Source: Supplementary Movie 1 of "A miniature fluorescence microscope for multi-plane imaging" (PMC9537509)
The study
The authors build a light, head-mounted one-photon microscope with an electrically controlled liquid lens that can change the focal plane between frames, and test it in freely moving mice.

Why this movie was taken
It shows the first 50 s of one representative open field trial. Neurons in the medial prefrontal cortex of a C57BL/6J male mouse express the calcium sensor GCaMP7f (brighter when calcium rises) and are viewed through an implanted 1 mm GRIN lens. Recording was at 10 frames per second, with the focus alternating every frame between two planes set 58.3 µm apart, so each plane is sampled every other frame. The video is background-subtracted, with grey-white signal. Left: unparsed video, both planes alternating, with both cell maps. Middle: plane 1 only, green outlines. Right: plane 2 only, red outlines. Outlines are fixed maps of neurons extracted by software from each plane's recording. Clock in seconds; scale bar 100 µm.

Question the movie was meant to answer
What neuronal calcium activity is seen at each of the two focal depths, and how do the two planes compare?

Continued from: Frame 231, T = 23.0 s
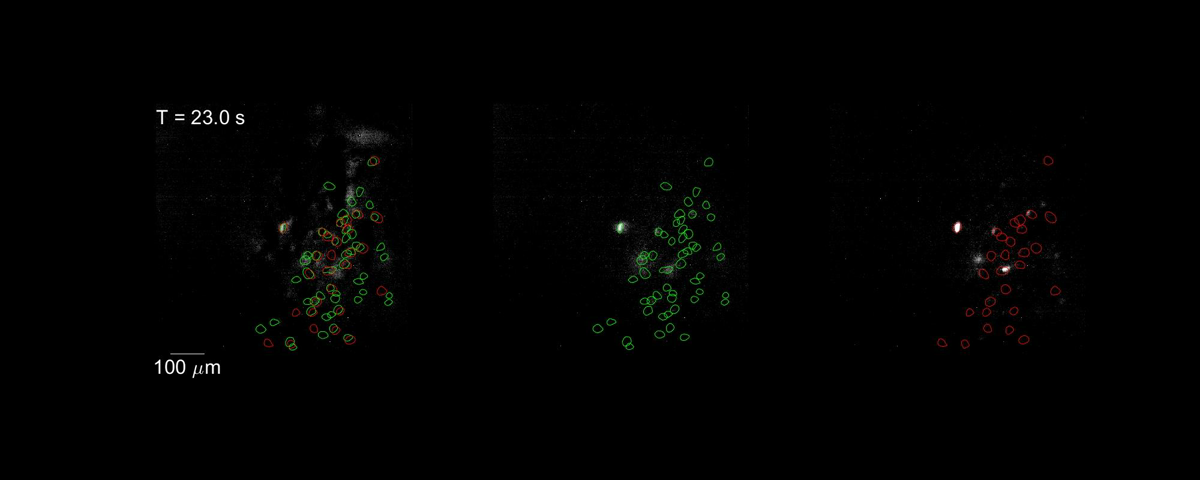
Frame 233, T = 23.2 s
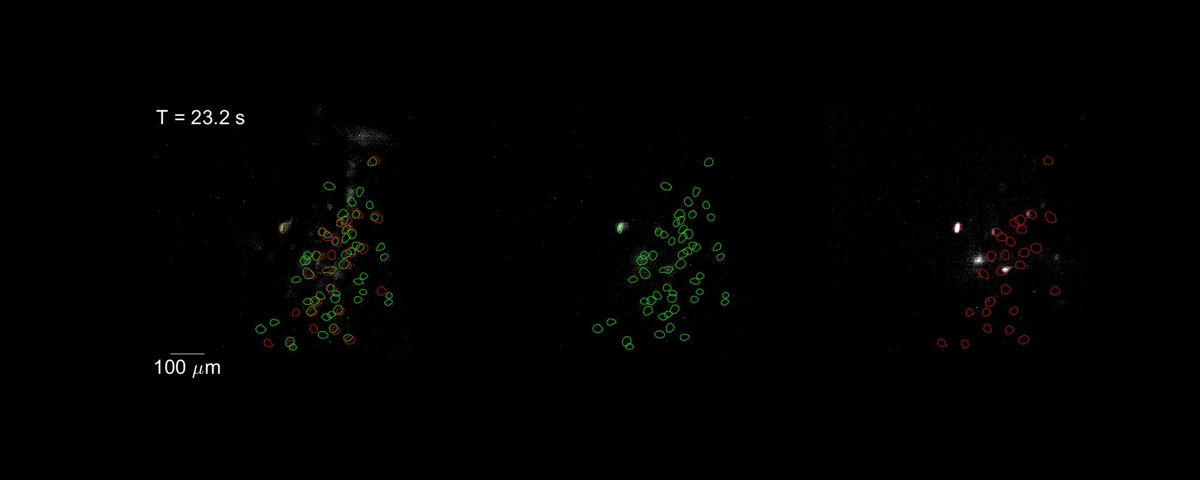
The neuron on the cluster's side facing the isolated cell continues its calcium rise, making a real burst more likely than a flicker. In plane 2 its core gains about half as much signal again by 23.1 s, with a halo around it, while the distant streaks stay level. This fits more calcium entering during spiking and binding GCaMP7f, although the sensor's own lag could also carry the signal upward briefly after the last spike. The stronger compact core again places the soma nearer plane 2, although the matching outlines belong to plane 1.

Plane 1's glow there dims slightly at 23.2 s, but the isolated neuron's surround, the mid-cluster glow and the general background dim with it. That shared change points to movement or background subtraction rather than calcium clearance in each cell. In plane 2 the isolated and mid-cluster neurons stay bright, while the edge and top neurons remain weakly lit, so the new burst adds to ongoing activity without visibly recruiting other neighbours.

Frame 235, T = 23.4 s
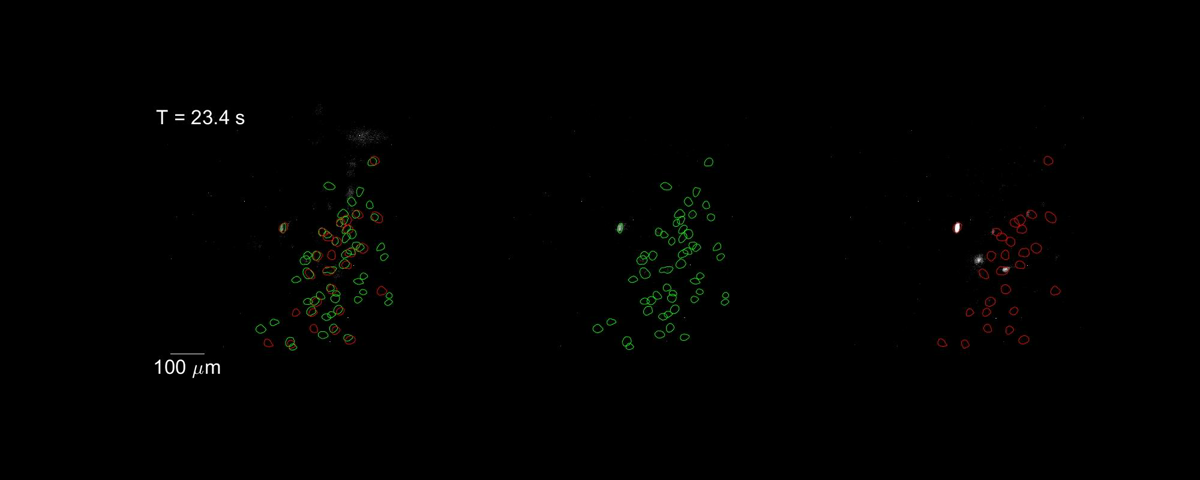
The neuron on the cluster's side facing the isolated cell stops gaining signal, but its calcium remains raised. In plane 2 its core loses about a third of its signal and its halo shrinks by 23.3 s, then holds at 23.4 s, while plane 1's wide glow disappears. The mid-cluster neuron drops by a similar fraction, and the edge and top neurons, the isolated cell's surround and the distant streaks weaken in the same step. The field-wide background lift is therefore ending. However, the facing-side and mid-cluster neurons each lose about twice as much signal as any dimmer site, so the background alone does not explain their fall; pumps probably also lower their calcium as spiking slows.

The core outlasts the lift, which supports a real burst in a soma nearer plane 2. With focus at plane 2 at 23.3 s, the unparsed view still shows this neuron and the mid-cluster, edge and top neurons lit, so none has clearly fallen silent. The isolated neuron's plane 2 core looks almost unchanged, though saturation could hide a small decline.

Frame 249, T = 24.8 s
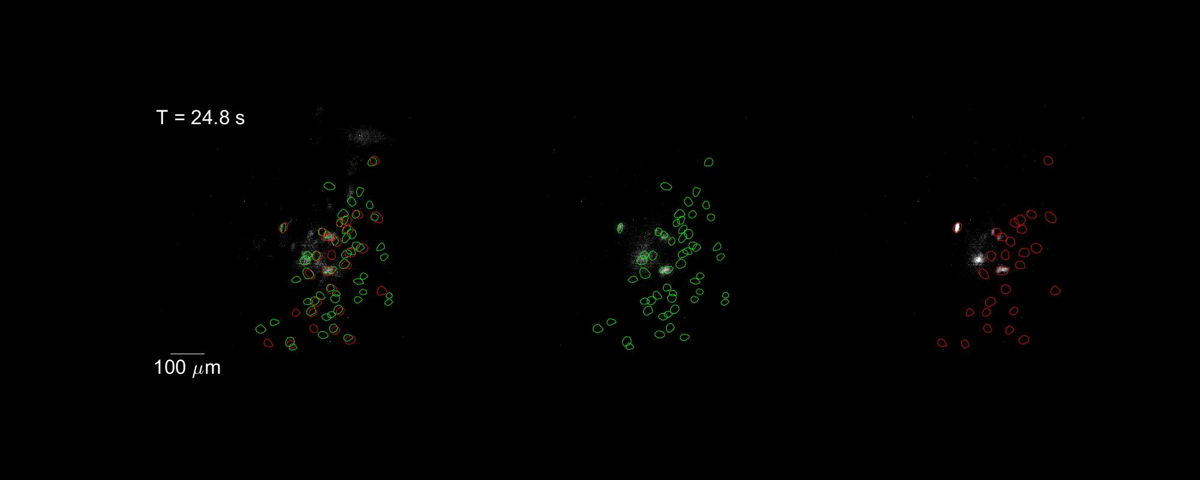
Three neighbouring neurons in the cluster raise their calcium nearly together after a short decline, while the isolated neuron does not visibly change. The neuron facing the isolated cell and the mid-cluster neuron keep fading in plane 2 through 24.3 s, the first almost to dark, although the background has already settled, as expected when clearance outpaces calcium entry.

By 24.6 s both have rebounded sharply in plane 2, and a neuron just inside the edge neuron has lit up. Plane 1 follows strongly by 24.8 s, with a broad glow around the facing-side neuron and compact signal at the other two. New spiking fits this fast rise. The isolated neuron and distant streaks hardly brighten with it, arguing against a field-wide background lift, although local movement remains possible. Shared input or local excitation could recruit the trio. The glow probably combines defocused soma light with active neurites, which these frames cannot separate.

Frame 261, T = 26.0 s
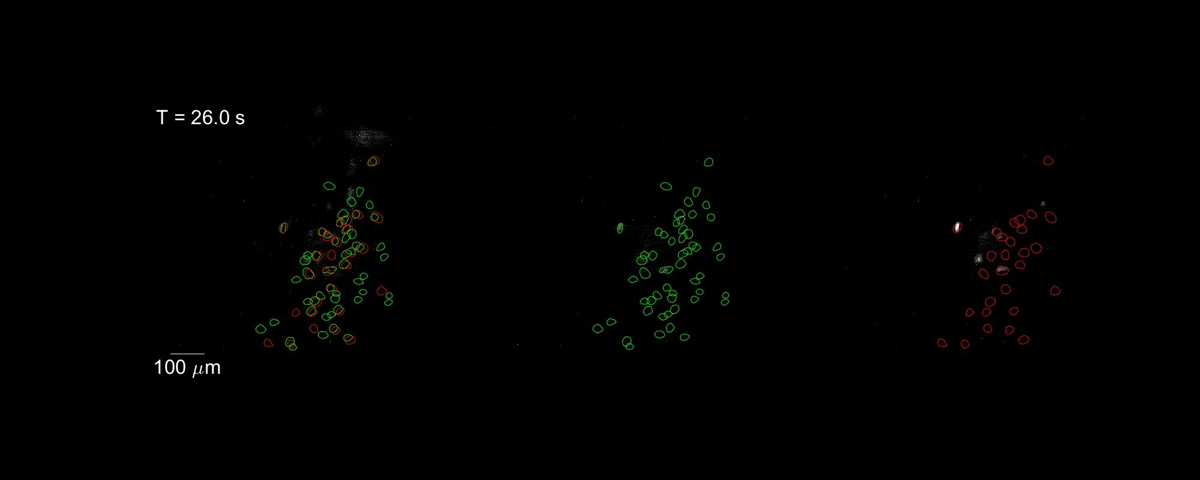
The trio's shared burst peaks and winds down, with each neuron fading at its own pace. The mid-cluster neuron and the one just inside the edge neuron are brightest around 25.0 s, so calcium was still building after 24.8 s. The inside neuron then falls fastest, halving in about half a second and nearly gone from plane 1 by 26.0 s, while the mid-cluster cell shrinks a little more gradually and remains weakly lit in both planes at 26.0 s. The facing-side soma, slowest of the three, takes about a second to halve in plane 2. This decline fits calcium clearance after firing slows; the isolated neuron stays bright and the distant streaks persist, so a field-wide background drop is unlikely.

The broad glow does not follow the somata. It holds nearly level to about 25.5 s in both planes, while the inside and mid-cluster signals roughly halve, and fades mostly after 25.6 s. It spreads above the facing-side soma rather than around it, which makes neurites or an unmapped, out-of-focus cell more likely than a simple halo.

A faint neuron near the upper far margin lights in plane 2, strongest near 25.5 s, again at a plane 1 outline.

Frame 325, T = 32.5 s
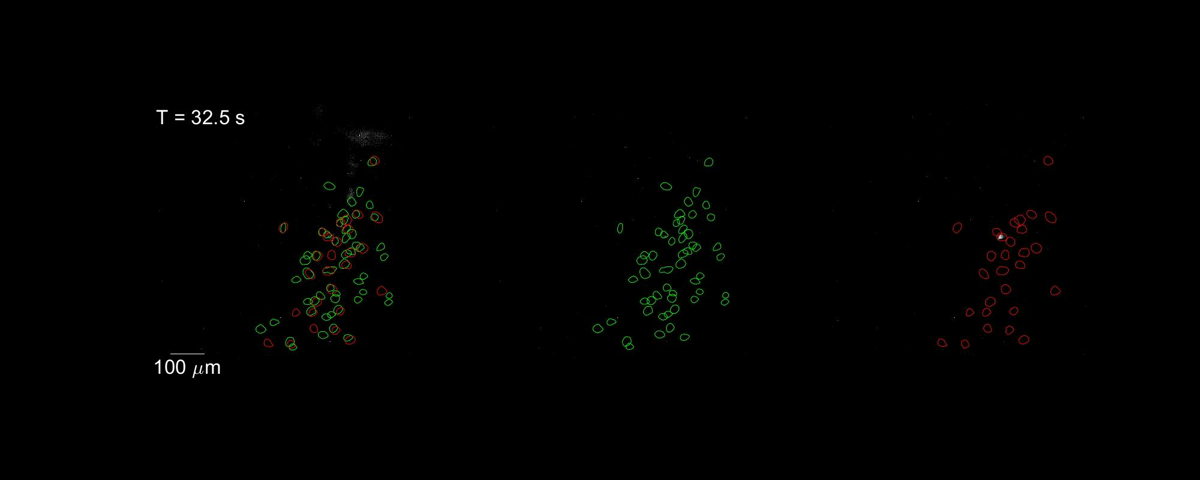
The isolated neuron's long activity finally ends and the population falls almost silent, after one more paired burst and then a solitary one. By 27.1 s the top neuron and one low in the cluster are bright in both planes on nearly coincident outlines, probably two cells each seen at both depths. Both are much dimmer by 28.1 s and close to baseline by 29.2 s, as expected when calcium clearance follows a short run of spikes. Shared input could link these well-separated cells, but so could chance.

The isolated neuron is nearly dark in plane 1 by 27.1 s, dims in plane 2 by 28.1 s and is dark by 29.2 s. Plane 2's fall looks abrupt partly because its core had been saturated; plane 1 had already been declining for about four seconds. Its earlier upturns at 17.1 and 22 s are the better evidence that the cell fired repeatedly. The facing-side and mid-cluster neurons also go dark.

After more than two quiet seconds the inside neuron bursts alone, lighting at 31.7 s and peaking at 31.9 s in both planes, though much brighter in plane 2. By 32.5 s it is already fading and visible only in plane 2.

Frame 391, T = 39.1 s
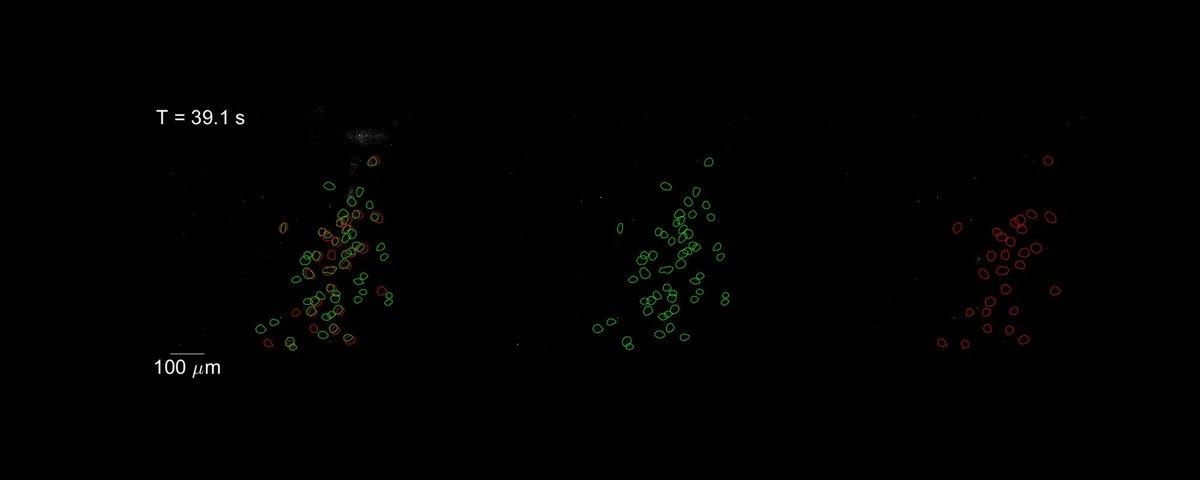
The network stays sparse for over six seconds, but it is not silent: several neurons fire one at a time, almost only in plane 2. The inside neuron, lit at 32.5 s, is nearly dark by 33.6 s and does not visibly recruit neighbours; its burst had halved in about 0.7 s. After a weak signal low in the cluster near 34 s, the deeper neuron that fired at 1.4 s bursts again at 34.8 s, and the lower neuron last seen at 17.4 s follows at 35.2 s. Each is back near baseline within about a second.

At 37.0 s the facing-side neuron switches on and peaks at once, about as strong as at 13.2 s, again on overlapping plane 1 outlines. It is weak by 38.0 s and barely visible by 39.1 s. Plane 1 shows only a trace, as expected from a soma nearer plane 2.

No two neurons burst strongly together here, so whatever recruited groups earlier is absent or weaker. Less shared excitatory drive or stronger local inhibition could produce this, but calcium alone cannot distinguish them. The background patches at both depths persist, so the light has not failed.

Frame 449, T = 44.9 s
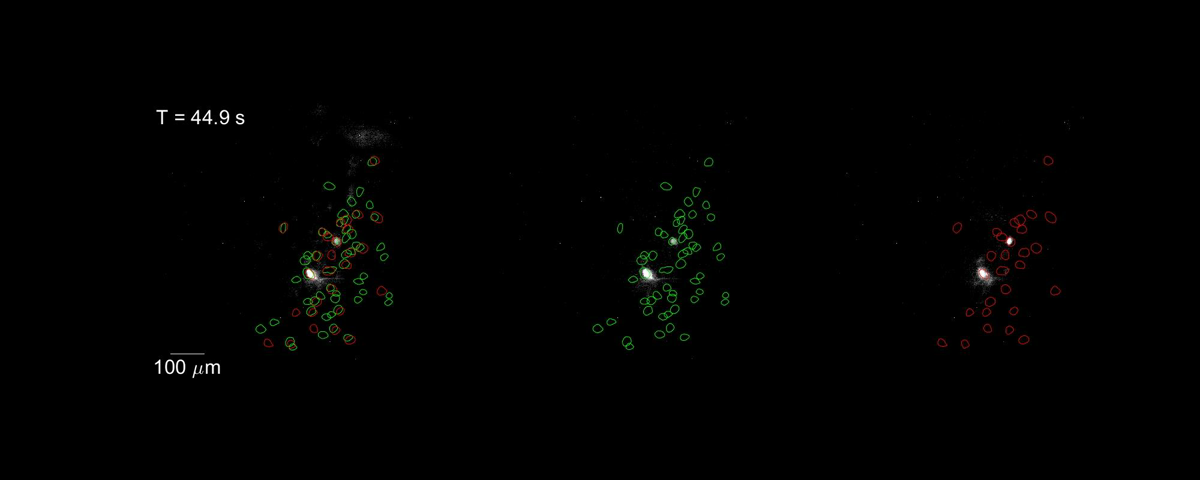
The run of isolated bursts ends when two neurons burst strongly within half a second of each other. Before that, a neuron just below the upper one flashes in plane 2 at 40.3 s, a far-side neuron follows weakly in both planes at 40.6 s, and the edge and mid-cluster neurons light together at 41.4 s. The edge neuron is clear in both planes, the mid-cluster one mainly in plane 2. Both are weak by 43.0 s and gone by 43.9 s, as expected from a short run of spikes followed by clearance.

At about 44.2 s an inner neuron, deeper in the cluster than the inside neuron and next to it, begins to rise, and by 44.6 s a neuron below the facing-side cell, roughly 120 µm away, has joined it. By 44.9 s the second is intensely bright in both planes, while the inner one is compact in plane 2 and dimmer in plane 1. Their outlines nearly coincide, so each is probably one cell seen twice. Shared excitation, released inhibition or chance could place them so close in time.

The stronger cell's haze differs between planes; neurites could contribute, but defocused or scattered light could too. Most neighbours stay dark, so recruitment remains selective.

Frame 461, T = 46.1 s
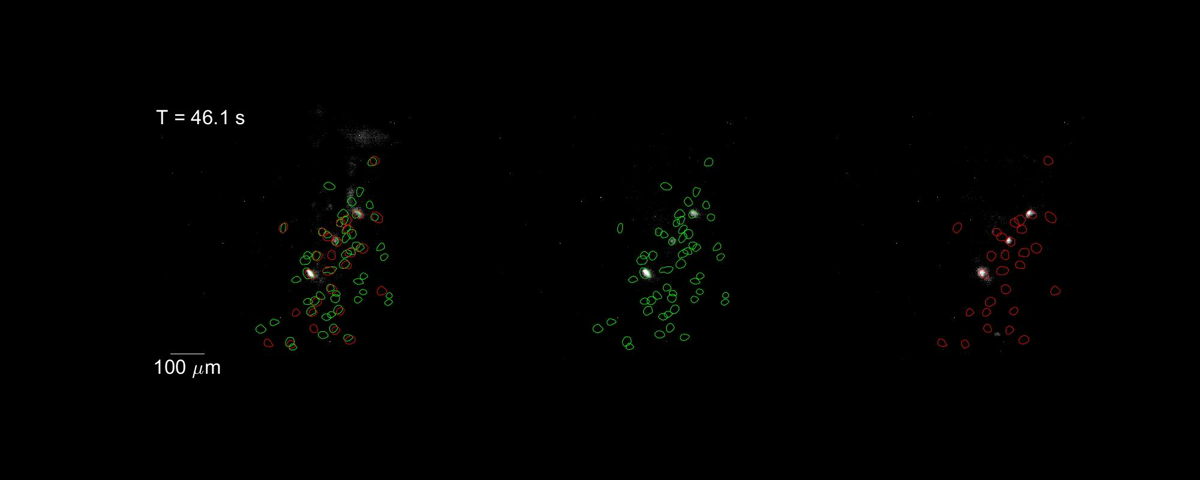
The two strongly active neurons begin to wind down as the top neuron starts its own burst, so activity again passes between cells. The strongest cell's haze contracts quickly by about 45.3 s, while its soma fades more slowly, faster in plane 2 than in plane 1, and is still very bright at 46.1 s. Firing has probably slowed, with pumps lowering calcium. Thin neurites could clear calcium first, but weak scattered light would also drop out of view early. The inner neuron dims to about 60% of its peak in both planes.

The top neuron is dark at 45.2 s, faint at about 45.5 s and bright in both planes by 46.1 s. This stepwise rise over several samples fits continuing spikes adding calcium. Its nearly coincident outlines suggest one cell seen at both depths. It starts almost a second after the strongest cell, and longer after the inner one, so a single brief shared input is less likely to explain all three.

A weak spot low in the cluster appears in plane 2 from about 45.6 s, again at a plane 1 outline.

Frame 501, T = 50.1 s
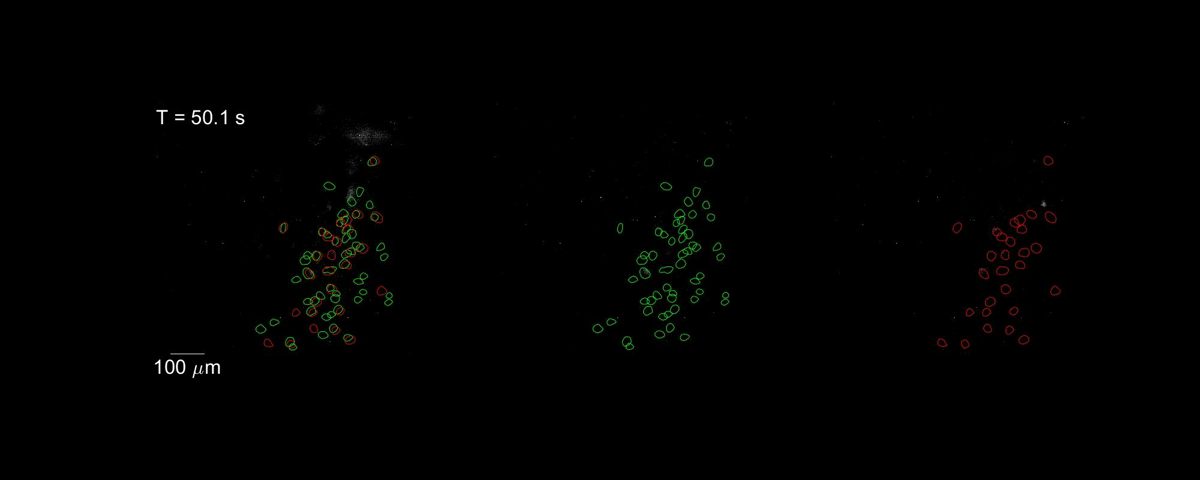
The population winds down to near silence after a brief, wider recruitment. At 46.4 s a mid-cluster neuron lights in both planes, slightly brighter in plane 1, and by 46.9 s two lower neurons follow, one almost only in plane 1 and one in both planes. The top and inner neurons are still bright, and the edge neuron and, very faintly, the isolated neuron show in plane 2. Shared input could do this. The background streaks gain only slightly, so movement or imperfect subtraction can account for little of it. By 47.4 s most of these signals have weakened, and by 48.1 s the top and inner neurons are almost dark.

The strongest cell fades over about four seconds, reaching near baseline in plane 2 by 49 s but still faintly lit in plane 1 at 50.1 s. That is slower than most declines seen earlier, suggesting a large calcium load, a few late spikes, or both. At 50.1 s a small signal at the far upper margin is lit in plane 2, again at a plane 1 outline.

Across the trial, firing is sparse and staggered. Strong bursts often reach both planes and most weak ones favour plane 2, but a few neurons favour plane 1, so the two depths sample overlapping, not identical, populations.

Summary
Medial prefrontal neurons admit calcium when they fire; GCaMP7f binds it and brightens the soma until pumps and exchangers clear it. In this trial, firing was sparse and passed between small, changing groups, with some neurons returning several times. A strong neuron near the top of the cluster and a weaker companion at its edge were active at 0 s. The top neuron was nearly dark by 2.1 s and fired again around 17, 20, 27 and 46 s; the edge companion burst again at 6.8, 16 and 41 s. A neuron isolated beside the cluster switched on by 13.2 s and stayed bright until about 28 s, with upturns at 17.1 and 22 s that suggest repeated firing. Meanwhile cluster neurons took short, staggered bursts, densest around 16-25 s, with three rising nearly together at 24.6-25.0 s. From about 29 to 44 s activity was sparse, mostly solitary bursts (31.9, 34.8, 35.2, 37.1, 40.3 s) with an edge and mid-cluster pair at 41.4 s. By 44.9 s two neurons had burst strongly, the top neuron followed by 46.1 s and several others near 46.9 s, and almost all were quiet by 50.1 s. Signals usually halved in about 0.3-1.1 s, consistent with clearance outpacing calcium entry.

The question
The movie answers this partly. Both depths show sparse, staggered calcium events, and their active populations overlap. Strong bursts often reach both planes on nearly coincident outlines, probably single cells seen twice (6.8, 18.2, 44.9 s). Plane 2 usually shows compact somata where plane 1 shows broader or dimmer signal (0.0, 22.8 s). In the unparsed view about three quarters of some fifty bursts are brighter at plane 2, including most weak ones. A few are about equal (2.0, 27.1 s) and a few favour plane 1 (7.1, 9.3, 46.4, 46.9 s), so plane 1 does add some activity of its own. Yet plane 1's map holds nearly twice as many neurons, and several cells on plane 1-only outlines shine mainly in plane 2. Those maps use the recording, perhaps including activity outside this clip. Defocused light, display saturation and separate background subtraction in each panel prevent a firm count of depth-specific neurons. The images at 0.2-0.4 s repeat the first three and add nothing.

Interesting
First, the isolated neuron stayed active for about 15 s while most bursts lasted a second or two. It could carry a sustained behavioural or internal state, or be a different cell type. The long activity is fairly certain; its meaning is a guess. Behaviour-aligned traces over many trials and cell-type-specific GCaMP would test it.

Second, three neighbouring neurons rose together at 24.6-25.0 s while the isolated cell hardly changed. They may share input or excite each other. Two of the three also fired alone at other times (31.9 and 37.1 s), so any coupling is not obligatory. Confidence is low from one event, since chance or local movement could contribute. Testing needs shuffled correlations after motion correction, then two-photon stimulation of one member.

Third, a glow above the facing-side soma held nearly level to about 25.5 s while two of the trio's somata roughly halved, then faded by 26.0 s. It could be active neurites or an unmapped, defocused cell. The glow is clear, but its source is uncertain. Soma-targeted GCaMP should weaken it if neuritic, and finer focal steps could reveal a hidden soma.

